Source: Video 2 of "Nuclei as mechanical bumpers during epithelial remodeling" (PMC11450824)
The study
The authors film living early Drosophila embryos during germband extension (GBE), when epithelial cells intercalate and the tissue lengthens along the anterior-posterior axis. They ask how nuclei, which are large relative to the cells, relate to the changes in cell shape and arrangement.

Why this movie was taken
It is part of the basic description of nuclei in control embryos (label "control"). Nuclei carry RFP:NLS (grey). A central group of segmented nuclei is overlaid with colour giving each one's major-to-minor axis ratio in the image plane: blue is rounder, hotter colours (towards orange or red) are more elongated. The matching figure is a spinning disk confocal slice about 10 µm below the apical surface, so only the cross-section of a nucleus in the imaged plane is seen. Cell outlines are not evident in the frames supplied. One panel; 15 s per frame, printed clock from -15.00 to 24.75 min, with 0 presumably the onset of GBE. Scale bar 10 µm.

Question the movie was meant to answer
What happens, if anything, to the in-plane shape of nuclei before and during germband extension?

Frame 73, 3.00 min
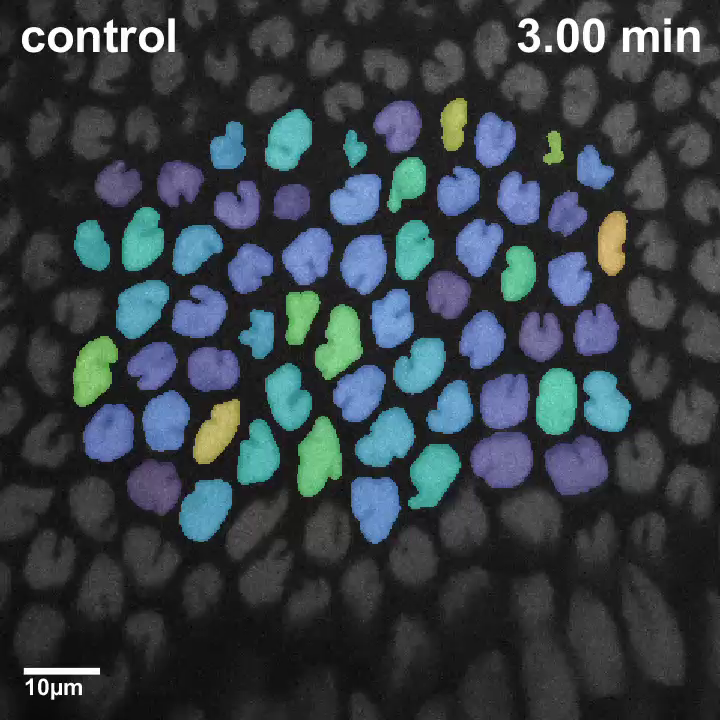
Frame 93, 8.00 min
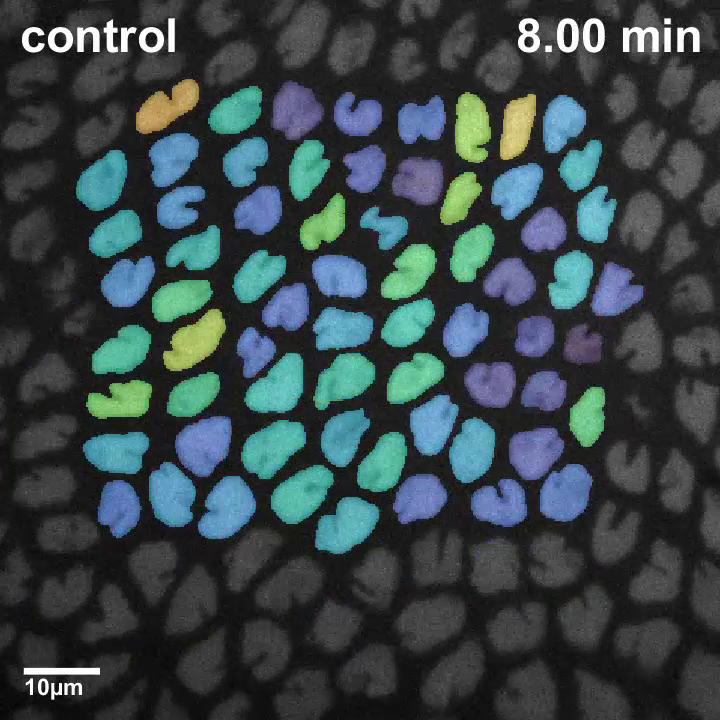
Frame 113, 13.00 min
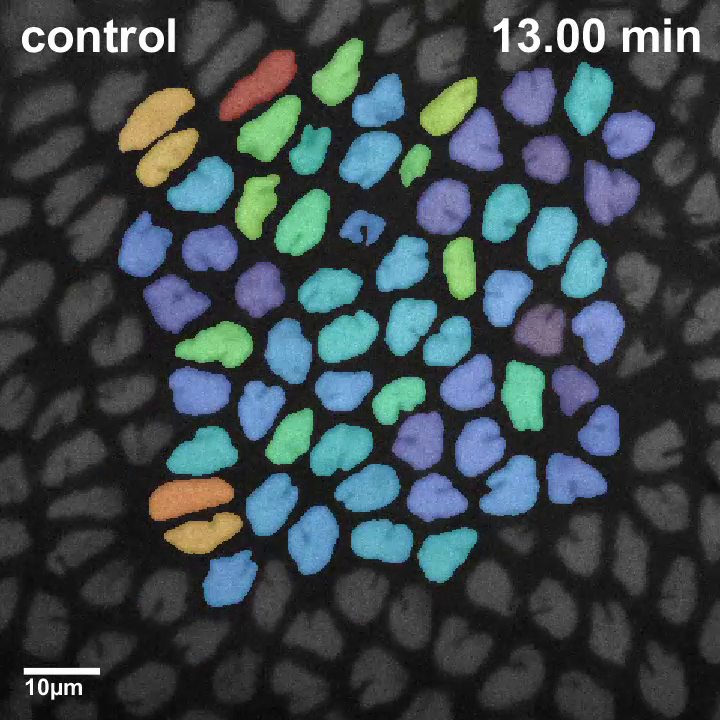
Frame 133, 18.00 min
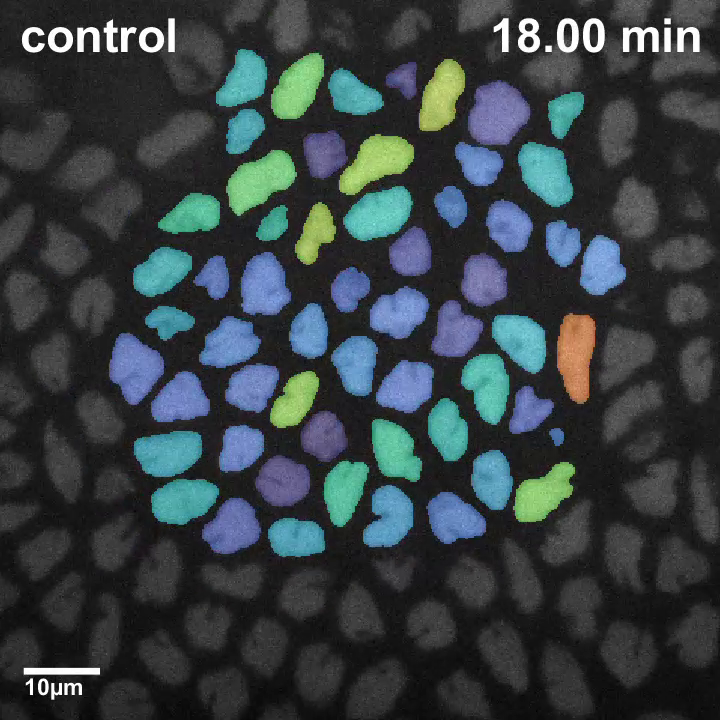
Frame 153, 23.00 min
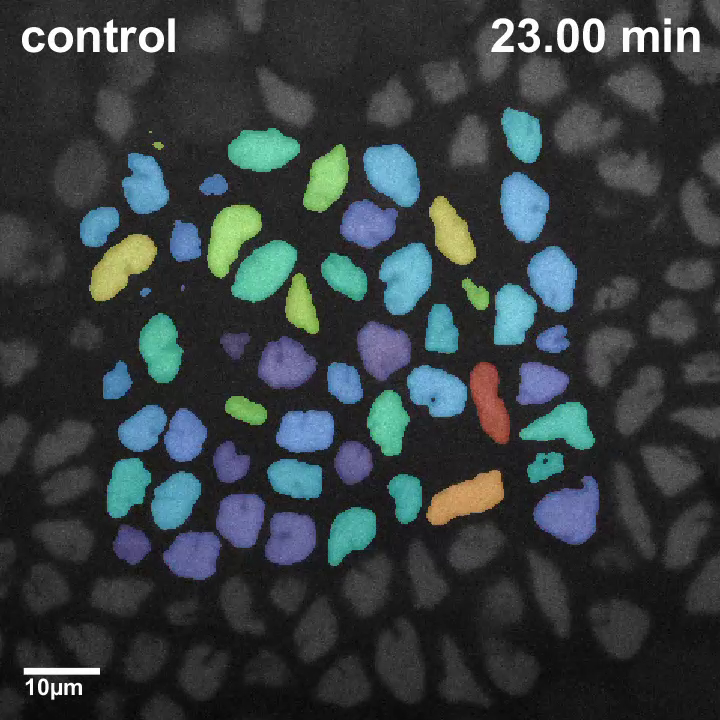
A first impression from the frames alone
Clefts may be sealing into internal seams rather than unfolding. Seen: before and just after time zero, most compact nuclei have a deep cleft open to the cytoplasm. By about 9-13 min the outlines are mostly smooth, but many nuclei keep a short dark line or spot inside the RFP:NLS area (for example at 8, 11, 13.25 and 18 min). Inference: part of the apparent cleft loss may be the two lips of the fold pressing together, leaving a buried seam that the outline no longer records. That differs from stretching taking up envelope slack, because the folded membrane reserve would persist. It would also change the measured axis ratio without any change in nuclear deformation, since filling a notch alters the fitted ellipse. A different optical level through the same fold could look alike.

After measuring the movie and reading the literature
Dark lines in nuclei fade with their clefts
In one fly embryo, the short dark lines inside nuclei are mostly found next to surface notches, are common before the tissue extends, and become rarer along with the notches, which does not fit clefts sealing into clearly visible lasting seams, though very faint seams cannot be ruled out.

The direct test could not be made. Tissue flow replaces the scored nuclei, so only three could be paired from early to late, and no envelope marker was filmed. What follows is a population result from one embryo.

Early germband nuclei carry grooves, and many show a short dark line inside the nuclear signal. The first reader suggested that clefts are pressed shut into buried seams. The lines are real, but they are not new when outlines smooth. Counted per nucleus, they mark 36 of 86 before extension, 28 of 71 at 5-10 min, 6 of 43 at 15-20 and 1 of 44 at 20-25. Notches fall too, from 16 of 86 to 1 of 44. Clearly visible lasting seams should accumulate instead.

Before 8 min, 71-81% of dark patches adjoin the deepest notch, against 8-10% by chance; after 8 min only about half do. Most therefore look like narrow parts of a groove, with the later ones less certain.

Some evidence favours the reader. Before 6 min, 33 of 74 open nuclei turned into nuclei with a line only, against 15 that lost both. Of those with a line only, 10 of 66 re-opened. At 6-14 min, the proposed sealing period, just 2 of 10 open nuclei gained a line only, and 6 lost both. So a narrowed state exists, but few nuclei inform the key period.

Faint seams are a real gap. Lines of 25% contrast are found in at least 83% of late nuclei, but lines of 16% in only about 12%. Averaging unmarked nuclei shows a small dip inward of the deepest concavity that persists late, 0.005 against -0.011 at random points. It shrinks rather than grows.

Optical level also matters. Video 3 is the same embryo coloured by depth. At middle depth, dark nuclei fall from 8 of 11 to 1 of 15, so level alone does not explain the fade there. But the most apical late nuclei keep marks in 40-49% of frames, too few tracks to test, and depth predicts little within single nuclei.

Filling every notch leaves the axis-ratio rise nearly intact, 1.24 to 1.42 against 1.26 to 1.47 raw.

The source figures I opened show grooves and centrosome notches but no loss curve. The nearest paper reports embedded microtubule arrays that leave nuclei over this period. Colchicine nuclei keep notches here. That microtubule departure relaxes the grooves is untested inference. Sealing as the main route: about 10%.

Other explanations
1. Sealing into lasting seams as the main cause of notch loss: about 10%. For: open-to-dark-only 33 of 74 before 6 min; small stacked dip remains late in unmarked nuclei; low-contrast lines are missed. Against: visible dark-only nuclei fall 15/61 to 0/44 from 0-5 to 20-25 min; some re-open (10 of 66 before 6 min); the stacked dip does not grow in unmarked nuclei (difference from random 0.033 before, 0.031 at 10-15, 0.016 at 20-25).
2. Slice level alone: about 15%. For: mark type varies with depth; marks stay common in the most apical late nuclei. Against: decline at matched index 0.4-0.6; O|S time coefficient -0.58 alone, -0.82 with depth (frame-level, not independent).
3. Nucleolus or chromatin for most marks: about 5%; could explain part of the half not near a notch after 8 min. No kuk control possible: Video 4 scores kuk as high as control, with a failing noise null.
4. Noise, overlay or replacement of scored nuclei by tissue flow: about 5% for the decline as a whole; replacement is real and makes this a population result.
5. Filled notches faking the axis-ratio rise: measured against. Median ratio 1.26 to 1.47 raw and 1.24 to 1.42 on convex hulls (bins of 835 and 535 nucleus-frames).

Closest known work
Nearest: PMC12697561 (opened; J Cell Biol 2025, follow-up citing the source paper as its own earlier work): microtubule arrays deeply embedded alongside germband nuclei, 'hot dog' grooves normally apical-basal, perinuclear microtubules down 64% at nuclear midplanes by 20 min. Same tissue, grooves and time. Left as new here: counts of notches and internal lines over time in one embryo; I found no such counts in the passages read. PMC11450824 (source, opened): apical notch with centrosome. PMC13650492 (opened): reversible nuclear wrinkles in human epithelial cells as excess envelope area. PMC12910434 (abstract only): shear reduces tall wrinkled endothelial nuclei.

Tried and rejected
Following single clefts from 0 to 15 min: 3 nuclei only. First drift correction crashed. Kuk as groove-free control: failed, noise. Depth change at transitions: small; before 0, dark-to-neither and dark-to-open both went with falling index, -0.07 and -0.06, and during 0-10 min both directions went with rising index, so depth does not predict direction. Detection of faint lines: poor. Stacked faint-seam test: small residual dip late, so faint folds not excluded. False axis-ratio rise: not supported.

